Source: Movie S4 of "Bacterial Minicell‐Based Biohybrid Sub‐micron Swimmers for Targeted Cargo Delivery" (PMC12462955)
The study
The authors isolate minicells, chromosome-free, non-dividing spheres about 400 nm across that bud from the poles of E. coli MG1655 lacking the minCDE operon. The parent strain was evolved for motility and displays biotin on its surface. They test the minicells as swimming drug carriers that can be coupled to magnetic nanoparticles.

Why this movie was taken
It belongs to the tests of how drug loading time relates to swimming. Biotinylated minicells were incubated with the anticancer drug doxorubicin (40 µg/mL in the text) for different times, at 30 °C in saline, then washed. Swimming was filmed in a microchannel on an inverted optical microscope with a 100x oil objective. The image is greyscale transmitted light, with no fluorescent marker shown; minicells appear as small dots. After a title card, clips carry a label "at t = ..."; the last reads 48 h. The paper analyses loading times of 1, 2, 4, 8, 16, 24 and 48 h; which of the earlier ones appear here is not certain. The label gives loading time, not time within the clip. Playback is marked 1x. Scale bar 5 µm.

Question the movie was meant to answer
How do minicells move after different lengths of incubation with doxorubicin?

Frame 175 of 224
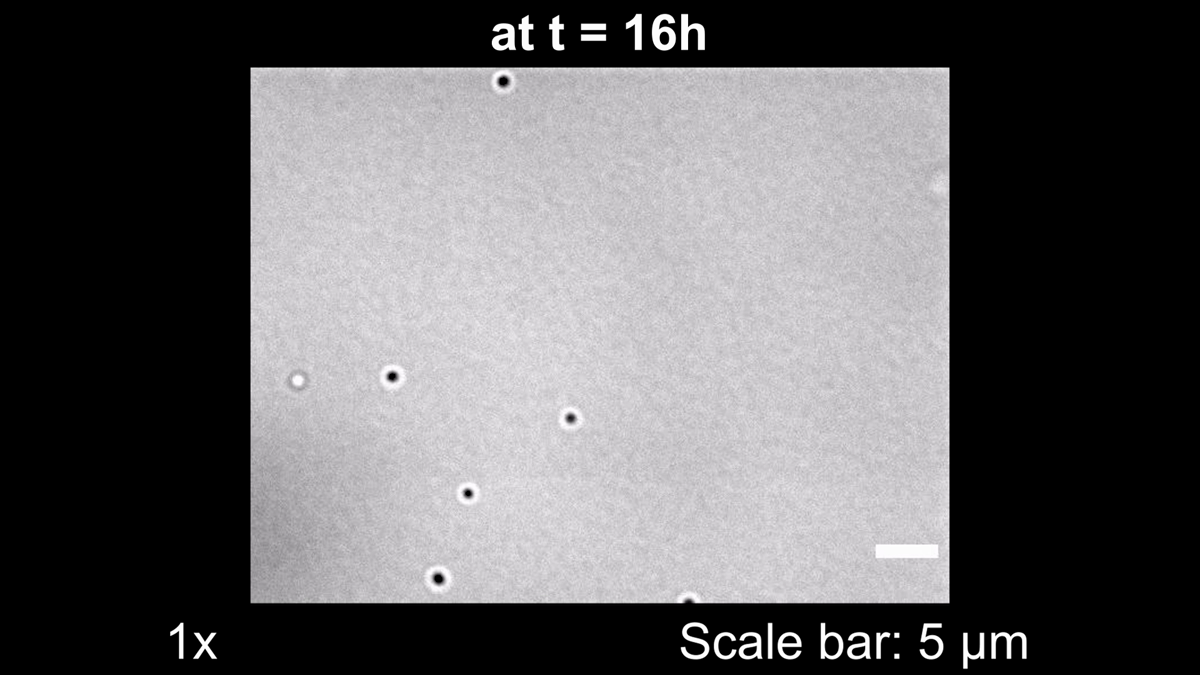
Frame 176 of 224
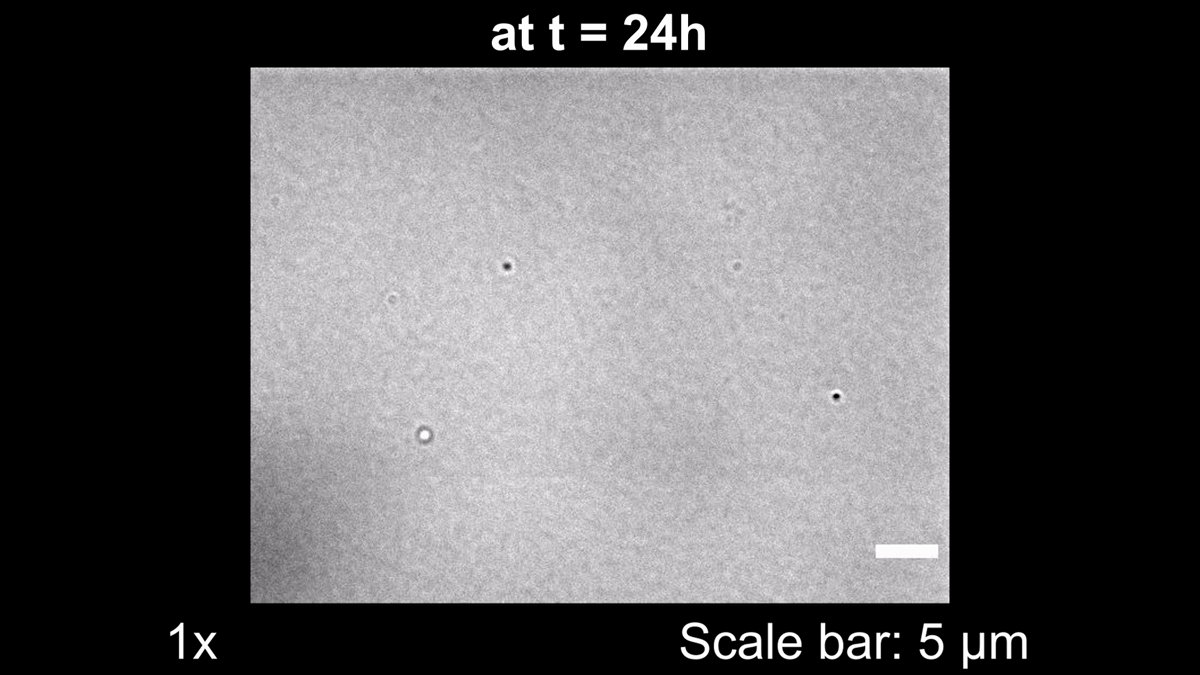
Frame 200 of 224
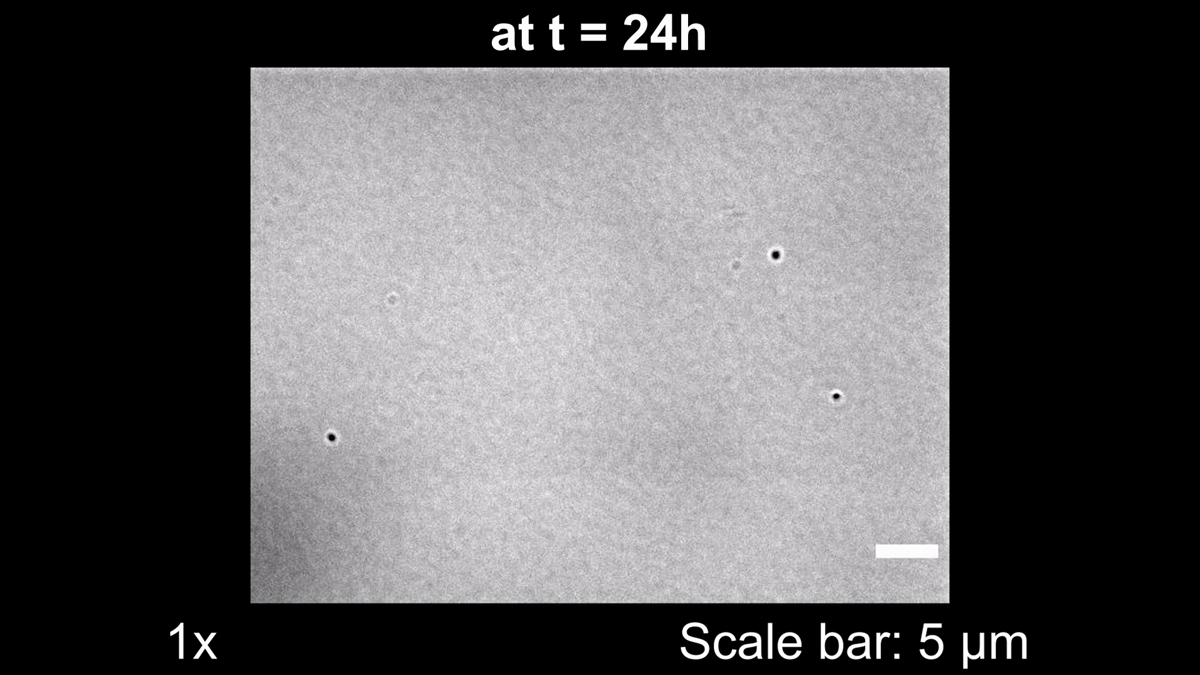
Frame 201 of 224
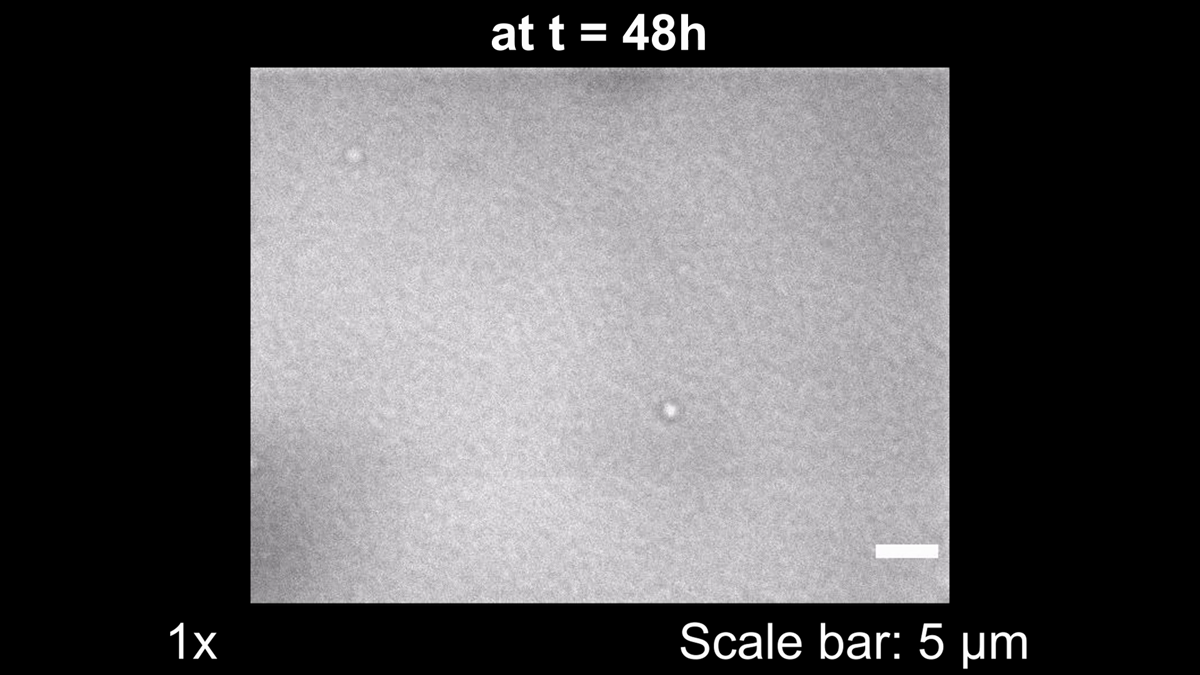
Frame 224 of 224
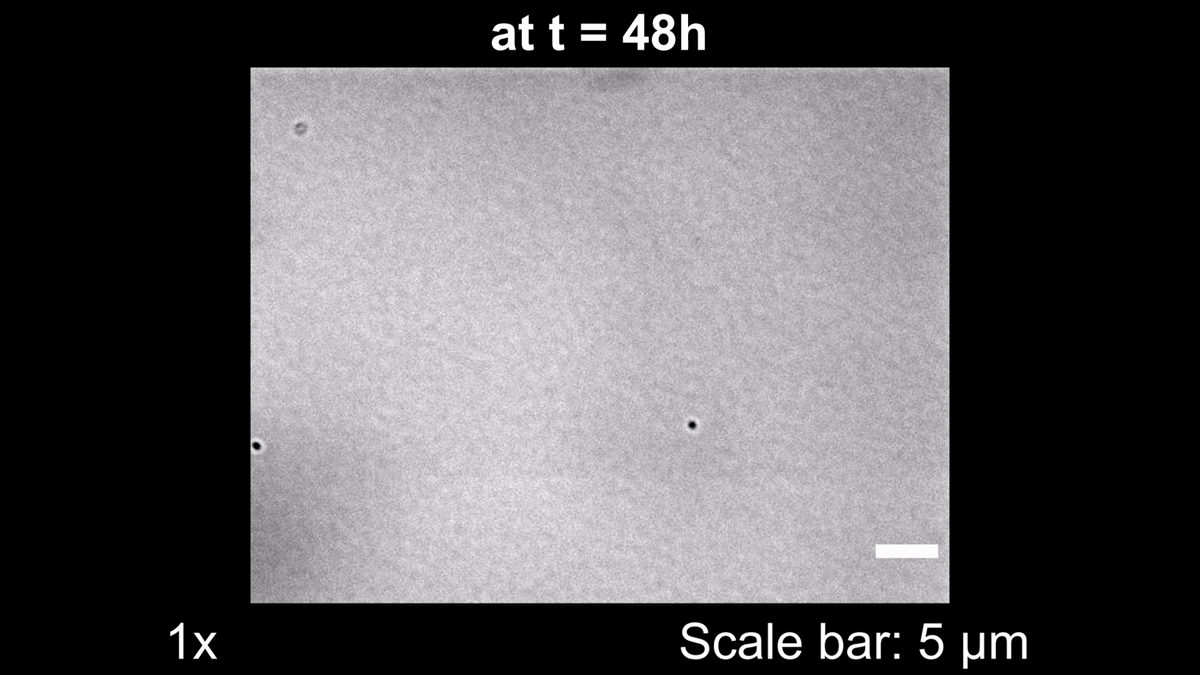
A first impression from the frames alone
After 24 h of loading a minicell reverses, passes back near its start, and its path bends the opposite way. Seen: it heads up and right with the heading bending counterclockwise (176-185), turns back abruptly, comes within roughly 2 µm of its first position by 192, then continues left with a clockwise bend (192-200) at about the same pace. The other swimmer continues rightward meanwhile, so flow is not the cause. Established: reversing motor rotation reverses both travel and wall-induced turning. Inference: this is the pattern expected of a reversed motor and not of random reorientation. It would mean switching, and perhaps CheY phosphorylation, outlasts a day of drug and starvation, although CheY phosphorylation needs ATP.

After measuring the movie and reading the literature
One minicell doubles back; opposite bending unproven
After a day in drug one of two tracked minicells made a real hairpin turn, but the claimed switch in the direction its path bends is no bigger than ordinary wobble, so the film cannot show that its motor reversed.

The claim is that a minicell loaded with doxorubicin for 24 h reverses, bends the opposite way afterwards, and so reveals a reversed flagellar motor and surviving CheY signalling. The tests that would settle it, labelled flagella or tethered motors, cannot be run on this movie; the curvature test that can be run came out null.

The hairpin is real, in one of two mobile tracks. The minicell travels 6.5 µm up and right, pauses for one frame interval, turns through about 156° and passes about 1.5 µm from its starting point. A stuck dot moves less than 0.03 µm and the other swimmer keeps going right, so drift and flow are not responsible. Two repeated frames exist but no splice.

The opposite bending does not stand. Heading changes by +2.4±3.0° per step over the whole outbound leg and by -4.1±2.1 on the return. Only chosen subsets of the outbound leg are significant, and an automatic track gave negative values on both sides. Windows from other swimmers scatter by 4° per step. The measure does pick up a clockwise bias across 173 windows, so it is not blind. Over eight other clean hairpins, three change sign; non-turning stretches change sign in 67 of 140.

The geometry also weakens the argument. The minicell is a defocused ring on the way out and comes through focus on the way back. If the stuck dot marks the glass (inference), wall-induced turning cannot be assumed for both legs. Nor does the return retrace the outbound line after frame 187.

Sharp turns are not confined to long loading: 10 automated events in 90 undrugged minicell tracks of S1, and one at 4 h, though none in 11 tracks at 0 h. Fig. S8a draws hairpins for undrugged minicells. The paper reports only speed against loading time. A sister study classifies runs and tumbles in E. coli minicells and finds motility for more than four days in glucose.

I conclude that this is a sharp reorientation of a still-motile minicell, most likely tumble-like. Points against me are the large angle, nearer to the 150° of forward-backward E. coli than to a usual tumble, and the absence of hairpins at 0 h. Reorientation without switching is also known, in jammed cells. One track with noisy curvature cannot separate these, and nothing here measures CheY phosphorylation or ATP.

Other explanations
1. Clean motor reversal with backward swimming (first reader); about 20%. For: 156° is near the 150° of forward-backward E. coli; E. coli minicells of the original Δmin strain mostly carry one flagellum (about 11% of flagellated ones had more); the signs on the hand track are opposite. Against: no retracing after 187; neither whole leg bends significantly; an automatic track gives the same sign on both sides (-1.1±3.5, -5.1±4.3); the outbound leg lies off the stuck dot's plane, so wall-induced turning need not apply there (inference).
2. Reorientation without motor switching (collision, rotational diffusion of a 400 nm body, bundle flip); about 10%. For: ΔcheY E. coli can reverse. Against: that follows jamming, and no obstacle is visible.
3. Flow, drift or splice: excluded.
4. Identity swap: unlikely; one object in view throughout the turn.

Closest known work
Nearest: PMC12203475 (opened in passages): motile E. coli minicells, runs and tumbles classified at 50 frames/s, chemotaxis by run elongation, motile for more than 4 days after purification. Differs: glucose present, no DOX. Left as new: only a single hairpin after 24 h with DOX in saline, mechanism unknown.
PMC7522084 (opened in passages): forward-backward E. coli, turns near 150°; whole cells with curly flagella, no drug.
PMC7326100 (opened in passages): E. coli reversal without motor switching; crowded whole cells.
PMC7834020 (opened in passages): near-wall curvature sign reads pusher or puller mode in H. pylori, the test the first reader had in mind; long near-wall tracks.
PMC3917375 (opened in passages): flagellar number and tumble bias in E. coli; trapped whole cells.

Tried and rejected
Heading regression over 12 frame choices: signs mostly as the first reader said, but significant only for subsets of the outbound leg (177-183 p=0.009; 178-183 p=0.048). The automatic track gives the same sign on both sides. Positive control: 173 windows from other tracks have mean -1.57°/step, SD 3.99, 32% CCW, so the regression detects a bulk clockwise bias; windows from one track are not independent, and this bias makes an outbound CCW bend the less common sign, a point for the first reader. Sign test over hairpins: 3 of 8, null, but 8 cases have little power. Retracing test: failed after 187. Two stuck-dot scripts crashed on a wrong position and were fixed in a check. S3 not opened. Frame rate is not given in the passages read; speeds are per frame.

